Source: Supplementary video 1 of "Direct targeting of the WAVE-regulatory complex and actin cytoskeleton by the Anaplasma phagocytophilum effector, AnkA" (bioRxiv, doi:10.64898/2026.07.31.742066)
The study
A. phagocytophilum lives inside neutrophils and delivers effector proteins, including AnkA, into the host cell. The authors look for the host proteins that AnkA interacts with and test what it does in mammalian cells.

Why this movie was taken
To watch AnkA in a living cell. B16F1 cells (a mouse melanoma line) were transfected to express AnkA fused to eGFP (green); there are no bacteria. The authors chose this line because it transfects easily, is well suited to studying migration and forms large lamellipodia. Cells were plated on laminin-coated glass-bottom dishes and imaged live on an AiryScan confocal microscope at 37 °C. Single panel, one channel: green shows where AnkA-eGFP is. One frame every 10 s; the printed clock (min:s) runs from 00:00 to 04:50. Playback is 7 frames per second. Scale bar 10 µm.

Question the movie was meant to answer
Where in the cell is AnkA-eGFP found, and does its distribution change as the cell changes shape or moves?

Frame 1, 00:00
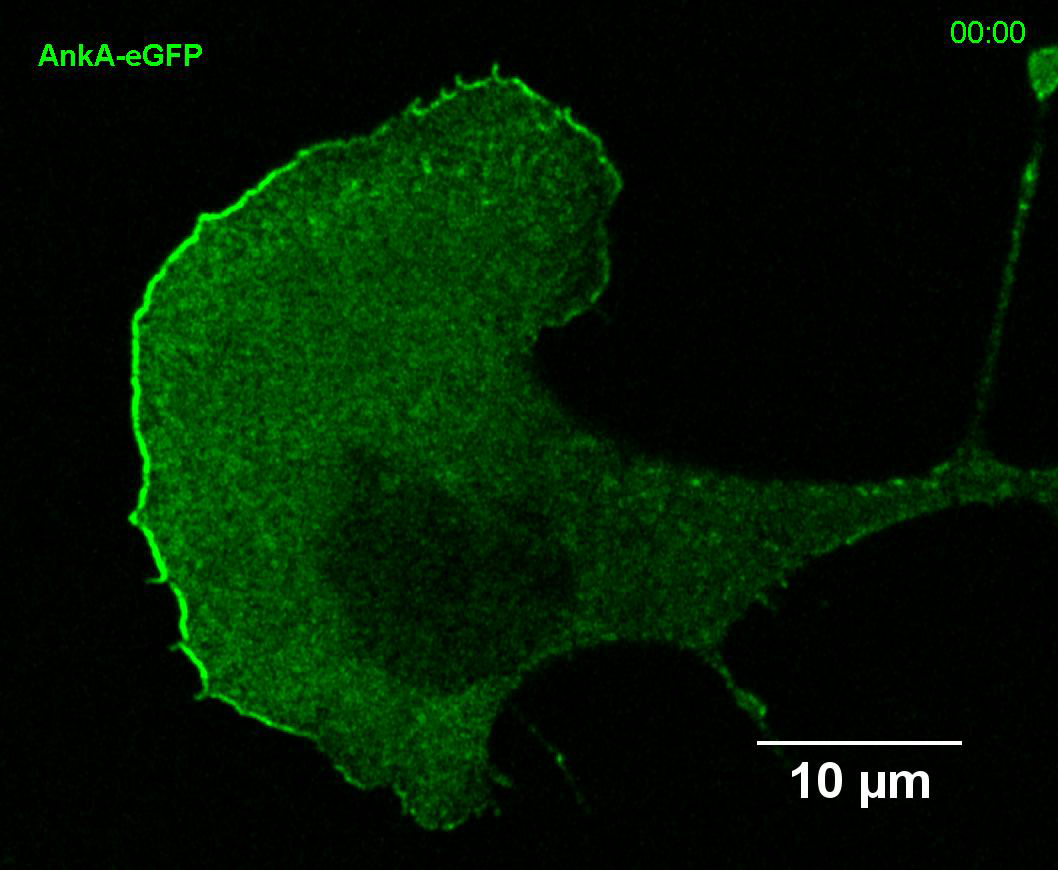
The cell is a polarised B16F1 melanoma cell, with a broad fan-shaped front and a narrow trailing process. In such cells on laminin, Rac is known to activate the WAVE complex at the membrane. WAVE switches on Arp2/3 to build branched actin, while Ena/VASP proteins and formins help elongate filaments; growth against the membrane pushes the lamellipodium forward. The experiment asks where a bacterial effector goes in this machinery when no bacterium is present.

AnkA-eGFP is already concentrated at the outermost rim of the fan, in a thin, nearly continuous line that also marks short spikes, probably microspikes or small filopodia. The rest fills the cytoplasm diffusely with faint puncta. A dimmer oval near the cell's rear is probably the nucleus; AnkA is known to enter host nuclei during infection, but is not enriched there here.

The line is much weaker along the concave flanks and the trailing process, which argues against uniform membrane binding. Its thinness also differs from the micrometres-deep actin network behind the edge and looks more like a tip-complex protein, so AnkA may bind something at the lamellipodial tip. A local membrane fold could also brighten the rim, and one frame cannot show whether this edge is advancing.

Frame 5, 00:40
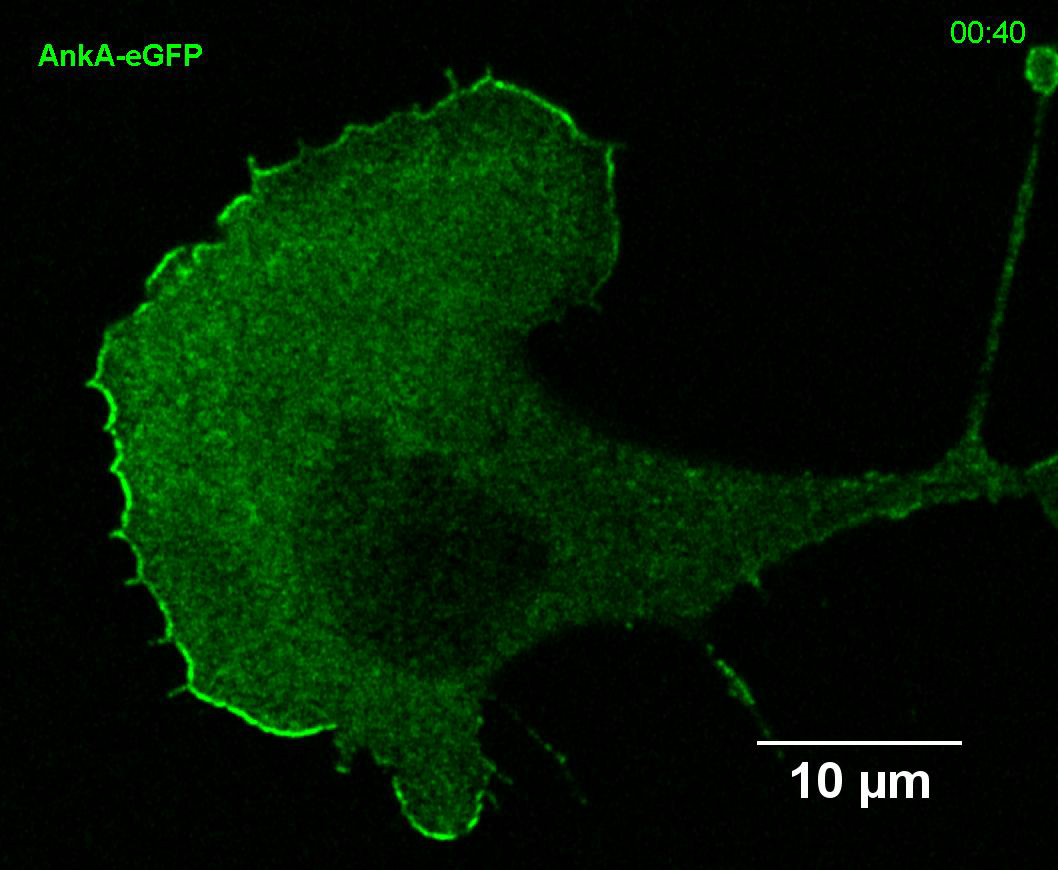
The lamellipodium is actively protruding, and AnkA travels with its tip. The bright main front gained about 1 µm in the first 20 s (roughly 3–4 µm/min), then slowed almost to a standstill as AnkA's line thinned and the edge became scalloped between spikes.

Protrusion is also being reorganised locally. At the shoulder of the fan, a short gap opened in AnkA's line at 00:10. It lay beside a bright arc that was still bulging outward at 00:20, and by 00:30 it had widened over a faint, blurred wedge. The sharp edge there had dropped back by about 1 µm while the neighbouring front held its ground, and by 00:40 short new AnkA arcs had formed along the set-back edge. The blurred wedge suggests that this strip collapsed or partly lifted off the laminin. AnkA also strengthened along the outward-moving flank of the far lobe and at the tip of the small basal protrusion.

Loss and reappearance within 10–20 s argue against a stable membrane coat and fit reversible recruitment to sites of actin assembly, probably via a tip component such as the WAVE complex or Ena/VASP. Whether AnkA drives or merely follows protrusion remains open, and folding of the edge could still add some brightness.

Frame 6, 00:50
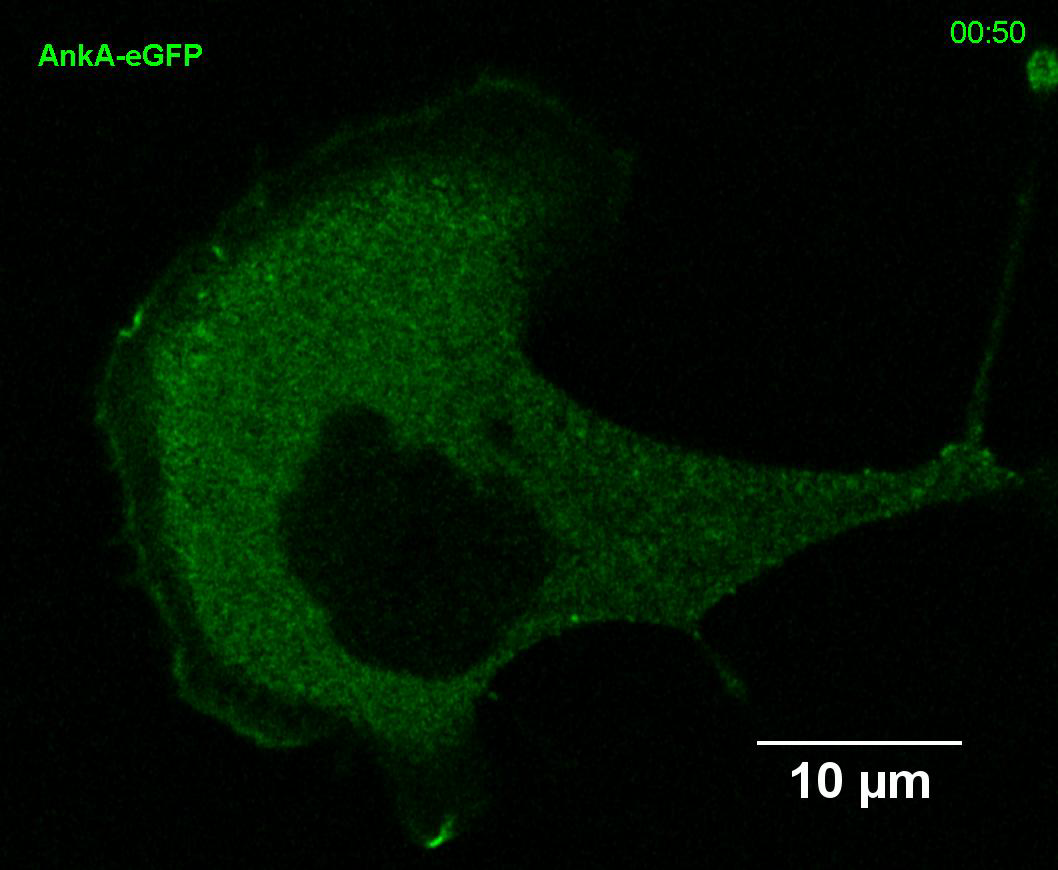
The cell has probably not shed AnkA from its edge: within 10 s the whole rim, trailing process and retraction fibres dim together while the outline stays almost in place, which fits a focal plane that has moved up off the laminin rather than a collapse of the lamellipodium. The dimming therefore says nothing about AnkA dissociating.

This higher slice shows the cell's architecture. The thick body is full of diffuse AnkA, whereas the lamellipodium around it, about 2–4 µm wide, is so thin that it mostly drops out. The nucleus, now sharply outlined, is strongly depleted of AnkA, so the earlier haze there was probably cytoplasm beneath it. Small dark rounds beside it are probably vesicles or vacuoles that exclude the protein.

A few short edge segments stay bright, at the shoulder where the new arcs formed and at the tip of the basal protrusion. These have probably lifted into small ruffles, suggesting AnkA can stay at an edge raised off the substrate, although folded membrane could contribute.

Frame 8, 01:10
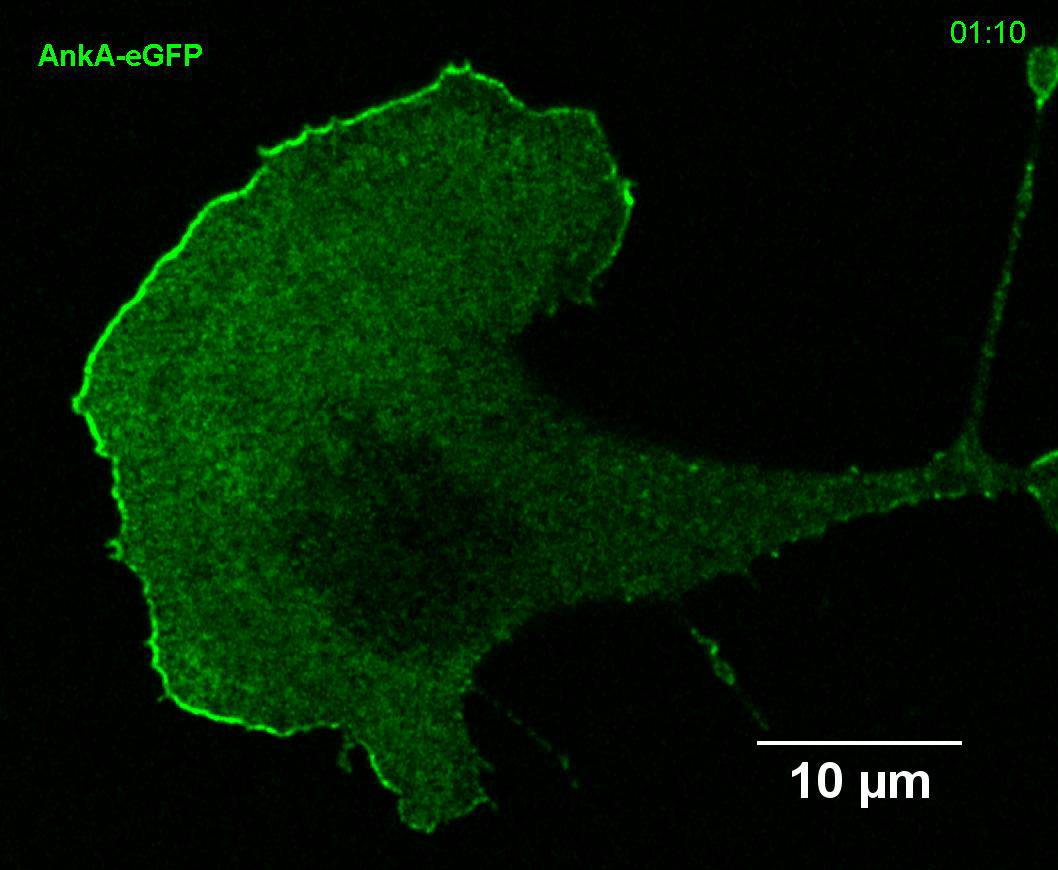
The shoulder that had stalled is protruding again, and AnkA now lines it as one of the brightest stretches of the rim. Since 00:40 it has recovered by up to about 1.8 µm, the most prominent corner of the front has gained about 1.5 µm, and the upper front about 1 µm. A small step with a weaker AnkA line still separates the shoulder from the upper front. The far side of the top instead sagged inward by nearly 1 µm, so neighbouring stretches of edge seem to run their actin assembly semi-independently, probably through local Rac–WAVE–Arp2/3 activity with Ena/VASP.

The return of the whole rim as the nucleus blurs again supports a focal shift at 00:50, so the recovery in brightness cannot be read as fresh recruitment. Within this one plane, however, AnkA is strong on the advancing front and weak along most of the trailing process. Near its far end, where the process is cut off by the field, thin flared edges are also bright; they may belong to this process or to a touching neighbour.

The basal protrusion has drawn back slightly, by roughly 0.5 µm, and the bright spot at its tip is gone. This fits AnkA fading where protrusion stops, though the spot may have been a ruffle left out of the present slice.

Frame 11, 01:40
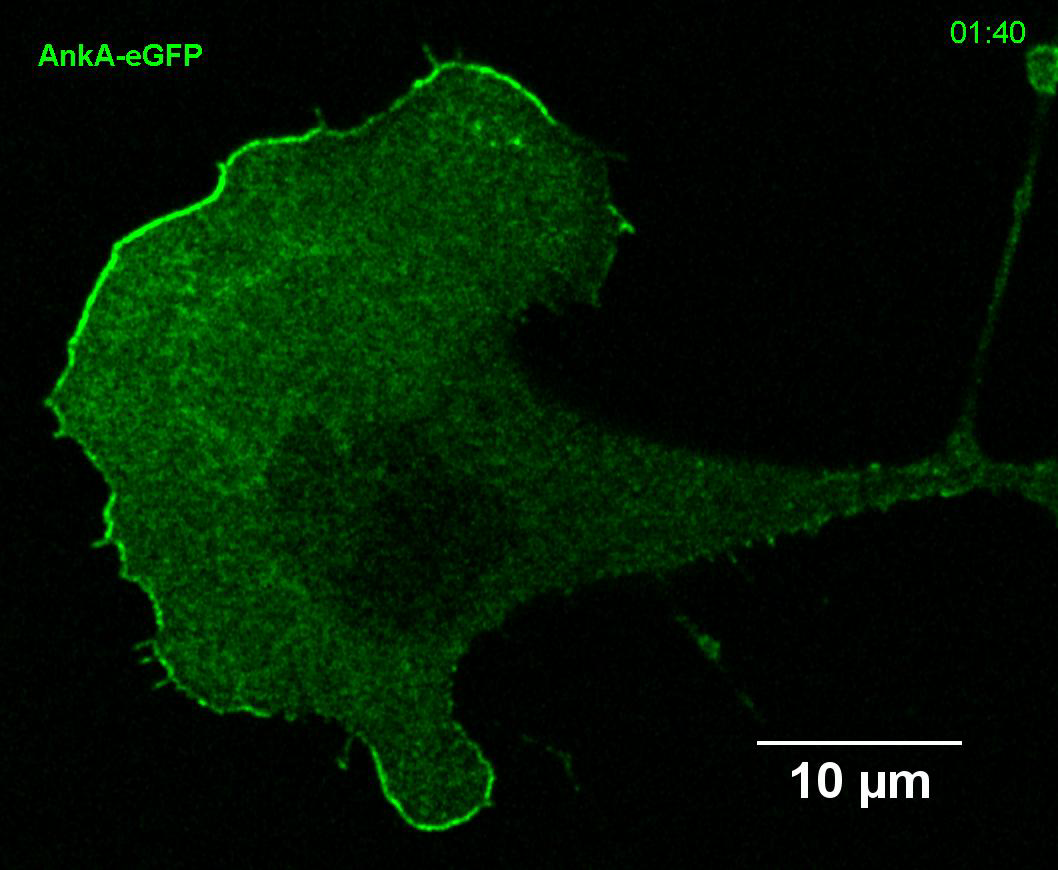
The cell is breaking its broad front into separate protruding lobes, and AnkA redistributes with them. The main front advanced about 2 µm in 30 s (roughly 4 µm/min) and kept a strong AnkA line. At the top of the fan, AnkA built up into a smooth arc as the edge bulged by about 0.5 µm. The stretch between these lobes drew back slightly and dimmed, as did the far shoulder, while the lower flank withdrew up to about 0.8 µm and its line broke up between exposed spikes.

The basal protrusion reverses its earlier retreat: its pointed end fills out into a rounded lobe, with an AnkA rim restored around it.

Opposite changes within a similar focal plane argue against refocusing. They fit a reversible tip partner, probably WAVE or Ena/VASP, gathering where actin assembly outpaces retrograde flow and contraction. Without a membrane marker, folding remains possible, and 10 s sampling does not show whether AnkA arrives before protrusion.

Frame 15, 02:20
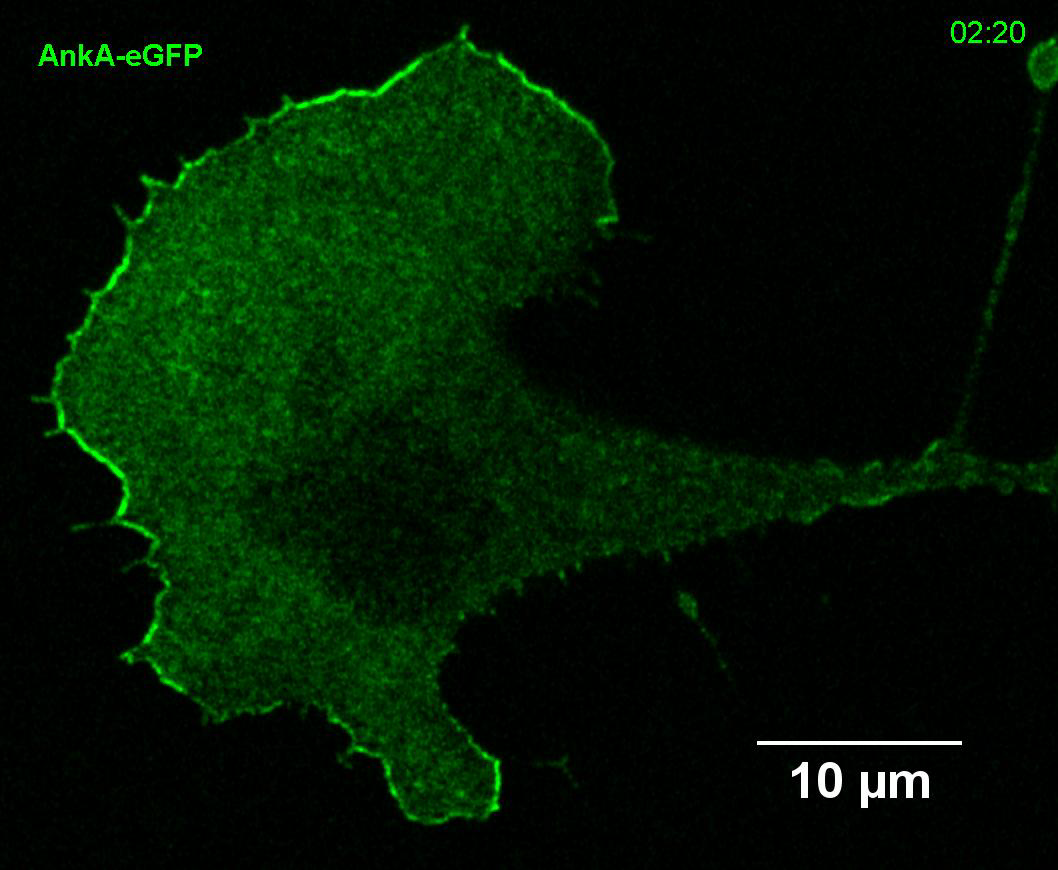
The cell loses two parts of its active front and rebuilds them within about 20–30 s, showing how briefly AnkA holds its place. At 01:50, a stretch of the bright main front lost its AnkA line over a faint, blurred wedge while its outer outline had barely moved, and by 02:00 it had become a notch roughly 1 µm deep. AnkA stayed sharp on both sides, so this was not a whole-cell focal shift. A thin AnkA line spanned the notch by 02:10, and part of it was bright again by 02:20. Strong AnkA therefore does not guarantee continued protrusion. The notch refilled at up to about 7 µm/min, faster than the earlier front, so the edge may partly have lifted and settled back; its upper lip also drew back and levelled it.

Below the main corner, the front lost most of its line over the same 20 s and fell back by about 1–1.4 µm, stranding long spikes. By 02:20 its upper part had re-advanced about 0.7 µm behind a bright AnkA line, leaving a concave bay beneath. Elsewhere, the upper fan gained about 1.5 µm, and the far shoulder advanced by about 1 µm and regained AnkA, while the concave flank below it withdrew, leaving spikes with little AnkA. This again fits reversible recruitment by a tip component, probably WAVE or Ena/VASP.

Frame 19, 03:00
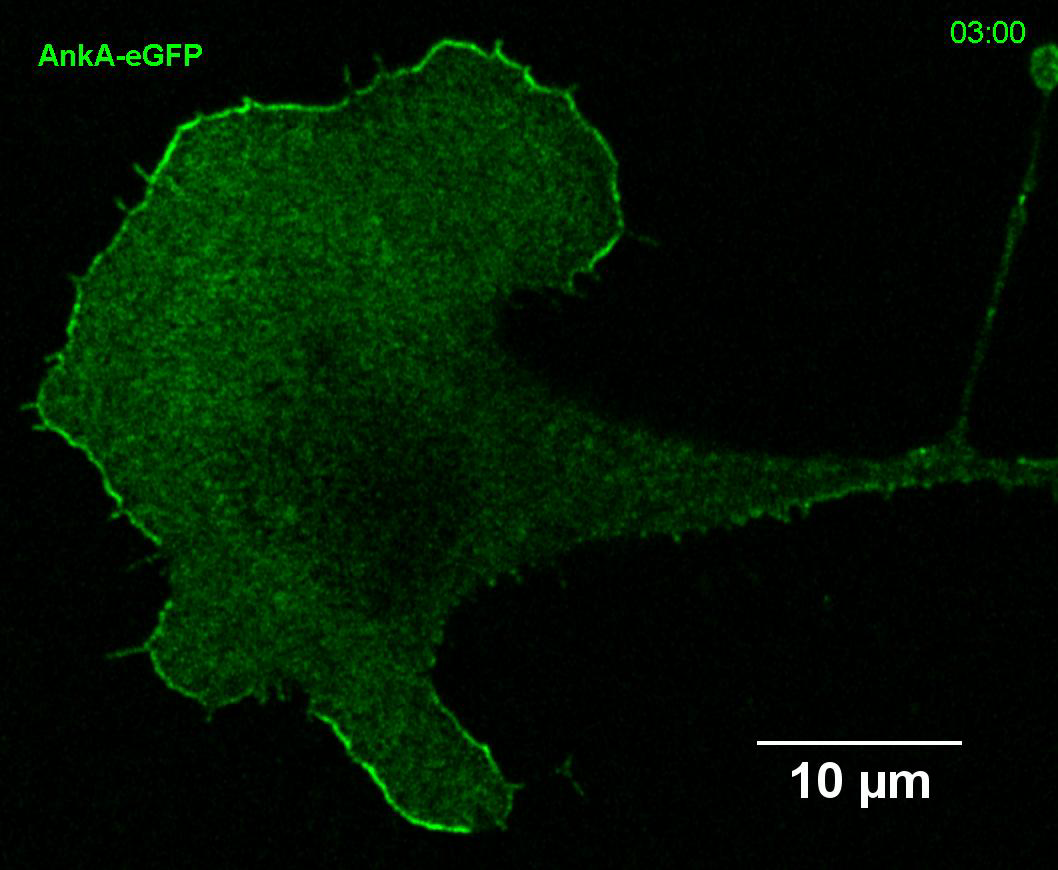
The cell resumes protrusion along the front that had stalled, and AnkA strengthens there as the edge smooths. The spiky upper front advanced up to about 2 µm while its spikes barely moved, so their bases were overtaken, as expected when branched actin fills in between bundles. In the last 10 s its upper corner gained roughly 1 µm and stayed bright, while the neighbouring stretch below stopped and its AnkA line thinned.

The withdrawing far flank reversed into a rounded, AnkA-lined lobe. The lower lobe drew back by about 1 µm, leaving a spike, and the notch above it lost its line. On the basal protrusion, AnkA shifted from one corner to the opposite flank.

Much of the dimming at the top and far shoulder around 02:40 is probably focal, since the nucleus sharpened then. The contrasting changes between 02:20 and 03:00 still support local, reversible recruitment by a tip component, but not that AnkA drives protrusion.

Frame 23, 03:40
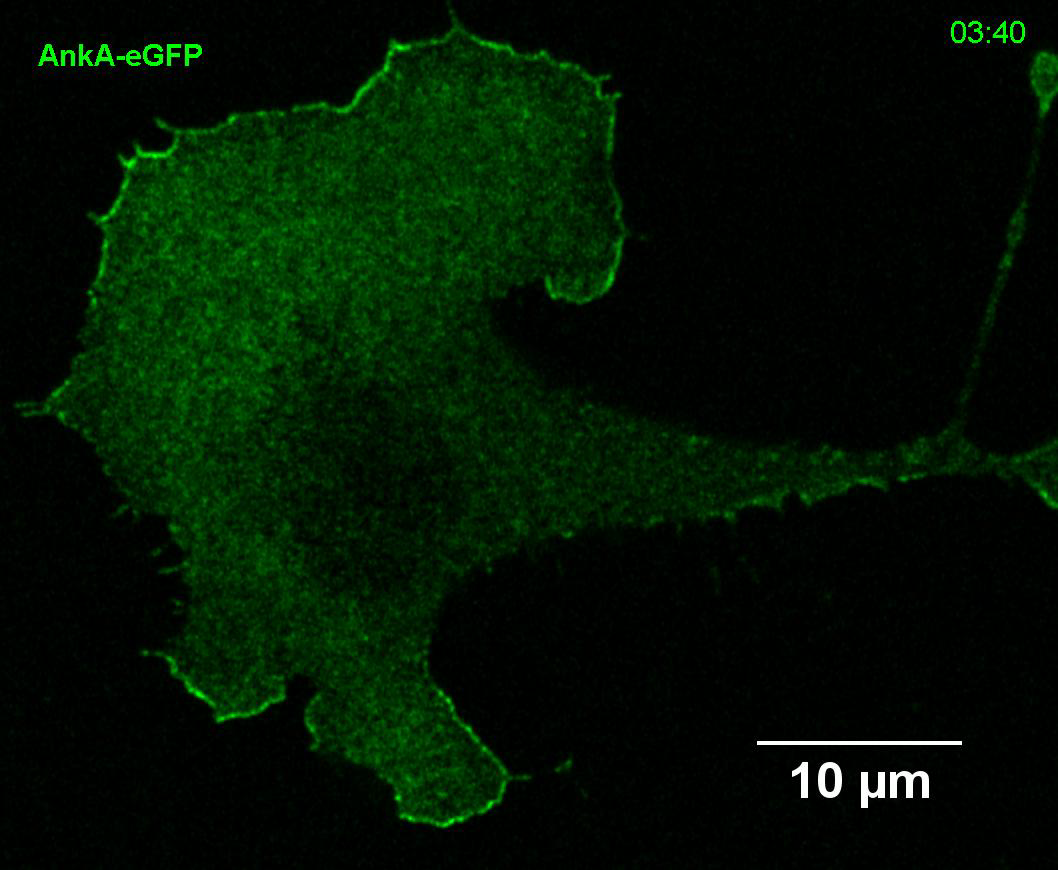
The cell moves protrusion away from the lower half of its main front and invests it in the top and the separate lobes. The upper front gained about 1.5 µm by 03:20, then stalled with AnkA still on its edge, held in short arcs between spikes, so AnkA can outlast protrusion for at least 20 s. The lower front lost most of its line between 03:20 and 03:30 as it began to withdraw, and was up to about 0.9 µm back by 03:40, pinched to a spiked point. Contraction and retrograde flow probably now outpace actin assembly there.

Meanwhile the top broadened by about 1–1.5 µm on each side, the far lobe rounded at its tip, and the lower lobe pushed down with a stronger AnkA line. On the basal protrusion, AnkA left one flank, which collapsed at 03:30 over a faint, blurred wedge like those seen before, and appeared on the tip and opposite flank. Such opposing changes still fit a mobile tip partner, such as WAVE or Ena/VASP.

The flared edges near the far end of the trailing process brightened again, as they had around 01:10. If they belong to this cell, recruitment is not confined to its front, but a neighbour touching the process cannot be excluded.

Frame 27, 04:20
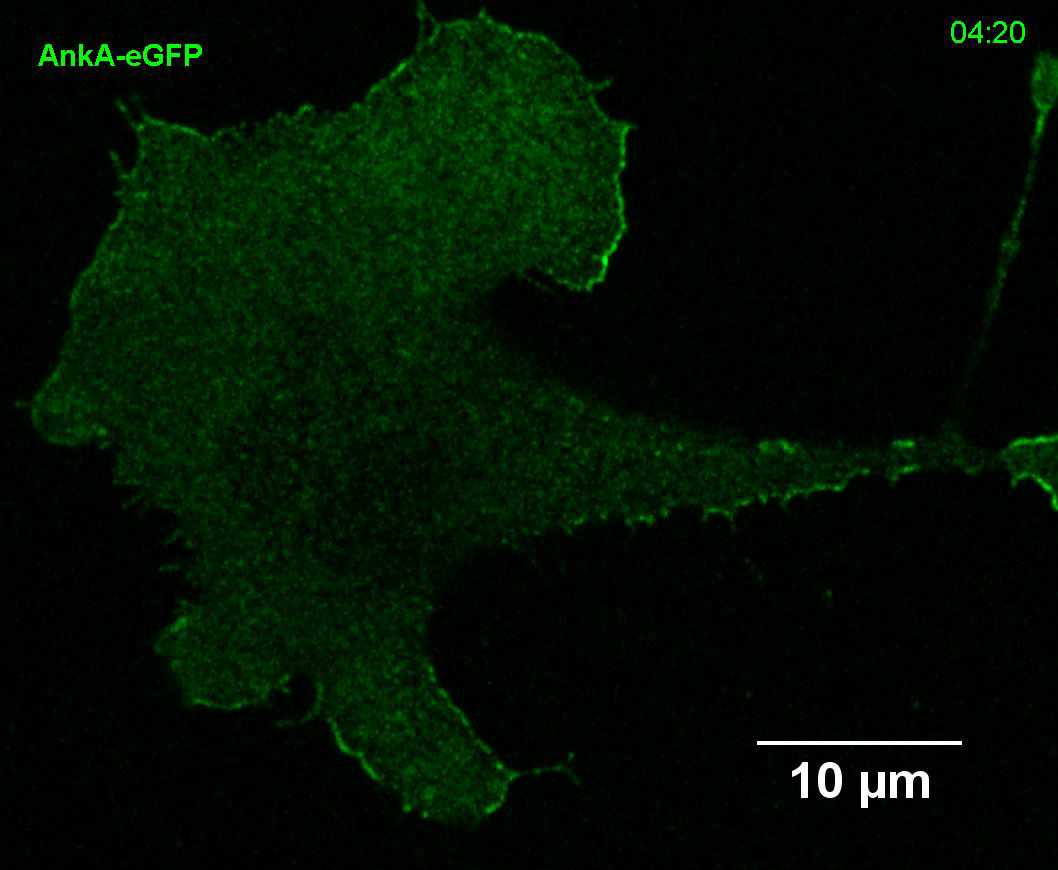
The cell swings protrusion back to the lower half of its main front. There the pinched point filled out by nearly 2 µm into a rounded lobe, and the edge above it advanced about 1 µm. AnkA returned with it, forming a continuous bright line by 04:10. The upper corner and adjoining shoulder, smooth at 03:50, drew back by about 0.5–0.7 µm, exposing spikes and fragmenting their line. Branched actin assembly has probably shifted between these stretches, moving AnkA's tip partner.

The nucleus sharpened at 04:00 and blurred again by 04:20, so the focal plane rose and fell. The front's dimming after 04:10 may therefore be partly focal. Seen sharply at 04:00, the nucleus also lies about 5 µm forward of its place at 00:50, so the whole cell body has followed the front at roughly 1.6 µm/min.

The top gained about 1 µm. On the basal protrusion, AnkA now lines a flank whose upper part lies over 1 µm inside its earlier position, so it does not mark only net advance, unless that edge has just restarted.

AnkA's short arcs along both sides of the trailing process and the flare near its far end are at their clearest at 03:50 and 04:20 and fade at 04:00, when the plane is high. Thin AnkA-lined edges thus exist at the tail too, but their apparent growth here is largely focal.

